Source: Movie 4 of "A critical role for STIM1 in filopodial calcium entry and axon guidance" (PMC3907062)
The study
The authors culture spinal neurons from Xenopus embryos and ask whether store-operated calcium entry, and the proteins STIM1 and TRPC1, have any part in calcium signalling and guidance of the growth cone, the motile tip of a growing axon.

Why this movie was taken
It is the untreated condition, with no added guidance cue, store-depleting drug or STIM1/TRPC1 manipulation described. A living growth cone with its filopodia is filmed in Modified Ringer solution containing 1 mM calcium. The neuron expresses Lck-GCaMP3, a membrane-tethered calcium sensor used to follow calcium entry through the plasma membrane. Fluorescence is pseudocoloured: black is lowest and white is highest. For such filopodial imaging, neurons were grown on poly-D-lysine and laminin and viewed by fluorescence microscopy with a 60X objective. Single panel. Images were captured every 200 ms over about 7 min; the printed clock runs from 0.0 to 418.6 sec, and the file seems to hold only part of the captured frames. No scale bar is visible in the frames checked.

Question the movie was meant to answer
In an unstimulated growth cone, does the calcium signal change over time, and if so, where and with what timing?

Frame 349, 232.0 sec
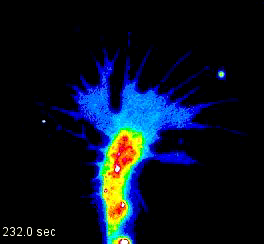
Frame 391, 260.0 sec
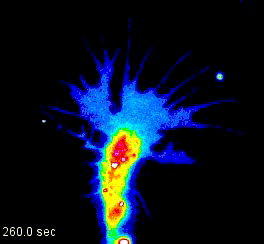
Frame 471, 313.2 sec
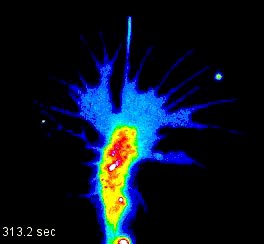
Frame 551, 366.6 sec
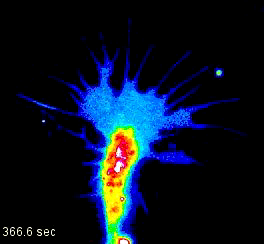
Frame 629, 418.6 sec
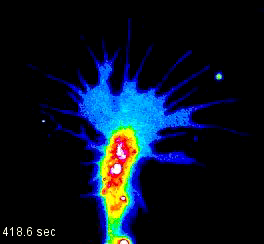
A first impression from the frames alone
A distal filopodial compartment bursts repeatedly at roughly ten-second spacing. Seen: the outer half brightens at 306.6, 316.0, 325.2 and 328.0 sec and clears by 333.2 sec, while the inner half is much dimmer and the veil does not respond. The series starts about 4 sec after the veil event collapses. Inference: a distal cluster of channels may have a refractory or refilling rhythm, and something along the shaft (pumps, buffering, a narrow neck) may keep calcium distal. The veil event could have primed the site. The spacing rests on few bursts, so a rhythm is only suggested.

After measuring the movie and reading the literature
Calcium bursts confined to a filopodium's outer half
One long finger of an unstimulated growing nerve tip lit up with calcium mainly in its outer half in about five irregular bursts over 27 seconds, which the authors' own figure already plots; no ten-second rhythm is supported.

The tests needed to show a rhythm, a barrier or priming by the veil either came out against the idea or could not be run. Regular intervals are absent. A sealed boundary is absent. There is only one veil event, and no drug or store measurement in this movie. What survives is one volley in one filopodium, already plotted by the authors.

A filopodium is a thin finger of the growth cone thought to sense its surroundings. Here the long forward one stays almost dark for five minutes, then its outer half lights up within one 1.33 s step at 306.5 s. The change is far beyond noise: the colour index rises from 0.12 (sd 0.04) to 2.65. Neighbours and veil stay flat, so this is not a focus shift or whole-cell rise.

The timing claim fails. Five peaks have intervals of 5.4, 4.0, 9.3 and 2.7 s, and only one is near ten seconds; a peak at 311.9 s had been missed. The authors' trace, from images taken every 200 ms, shows the same volley shape. In one filopodium of the netrin movie, before netrin, 12 distal flicker intervals also vary, with a CV of 0.58.

The confinement is real but graded. The rise fades from about row 42 to row 58 of a shaft spanning rows 17 to 80, and one step later some signal reaches the inner half. Local entry, spread and clearance would explain this without a special barrier (inference).

Outer-half onset is not a rule in this cone. Of five filopodial episodes examined, two start in the outer half and three at a branch point, mid-shaft or near the base. In the calcium re-addition movie the entry is brightest mid-shaft.

A strong veil event ends about 4 s before the volley. It is the only one, and four of five filopodial episodes have none before them. A coincidence this close has a chance of roughly 11% (rough estimate).

The source paper contains the finding. Its Fig 4A box F3 is this filopodium and its trace is this volley; Fig 4G maps entry sites and shows a tip-side burst. The text reports dependence on STIM1 and TRPC1 from group data. In the STIM1-DN and TRPC1-MO movies, the one long filopodium examined in each has no comparable burst, which is weak agreement.

What remains is a small correction: the bursts in this filopodium are irregular rather than periodic. Testing priming would need many veil events in many cones, compared with time-shuffled data.

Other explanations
1) Refractory or refilling rhythm near ten seconds: about 3%. Against: 1 of 4 intervals is near ten seconds here; S9 intervals are broad. A loose minimum interval cannot be tested with so few.

2) Veil event primed the filopodium: about 5%. For: the 4 s gap, and the veil signal reached the filopodium base (0.57 to 1.10 at frame 453). Against: one veil event; 4 of 5 filopodial episodes had none before them; the outer half stayed dim until the jump. With five episodes in 420 s, the chance that at least one falls in the 10 s after one event is about 11% (rough estimate, inference).

3) Structural barrier at mid-shaft (neck, pumps, buffering): about 10%. For: steep fall near row 50. Against: the fall is graded, signal passes at frame 463, and in S9 distal signal creeps to the base over tens of seconds. Untested.

4) Focus, movement or coding artefact: under 2%. Neighbours and veil are flat, and the authors' trace agrees.

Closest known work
PMC3907062 (source; passages and Figs 3, 4, 5 opened) is the nearest: same filopodium and bursts plotted, entry sites mapped, called periodic. Left as new: only the interval list, which is irregular, and one unexplained veil coincidence.

PMC9414478 (passages opened): store-operated entry and filopodia in an epithelial line; no comparable single-filopodium bursts in those passages.

PMC5670157 (search result only, not opened): calcium transients in motoneuron growth cones.

Earlier Xenopus work (source refs 14, 15) is known only through the source's citations, not opened.

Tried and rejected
Event detectors across movies also caught a drifting bead, moving filopodia and veil edges, so counts are not used as rates. The last gave 27 hits here, 1 in S7, 12 in S8, 72 in S9 and 11 in S3; the S8 hits mean that absence there is claimed only for the one filopodium examined.

S9 intervals over the whole pre-netrin record (2.7-22.7 s, CV 0.67) include a near-saturated plateau, so only the 160-230 s window is used.

Veil priming cannot be tested with one veil event. Kymograph edges at rows 48 and 64-66 match compression blocks and were not read as biology (inference).

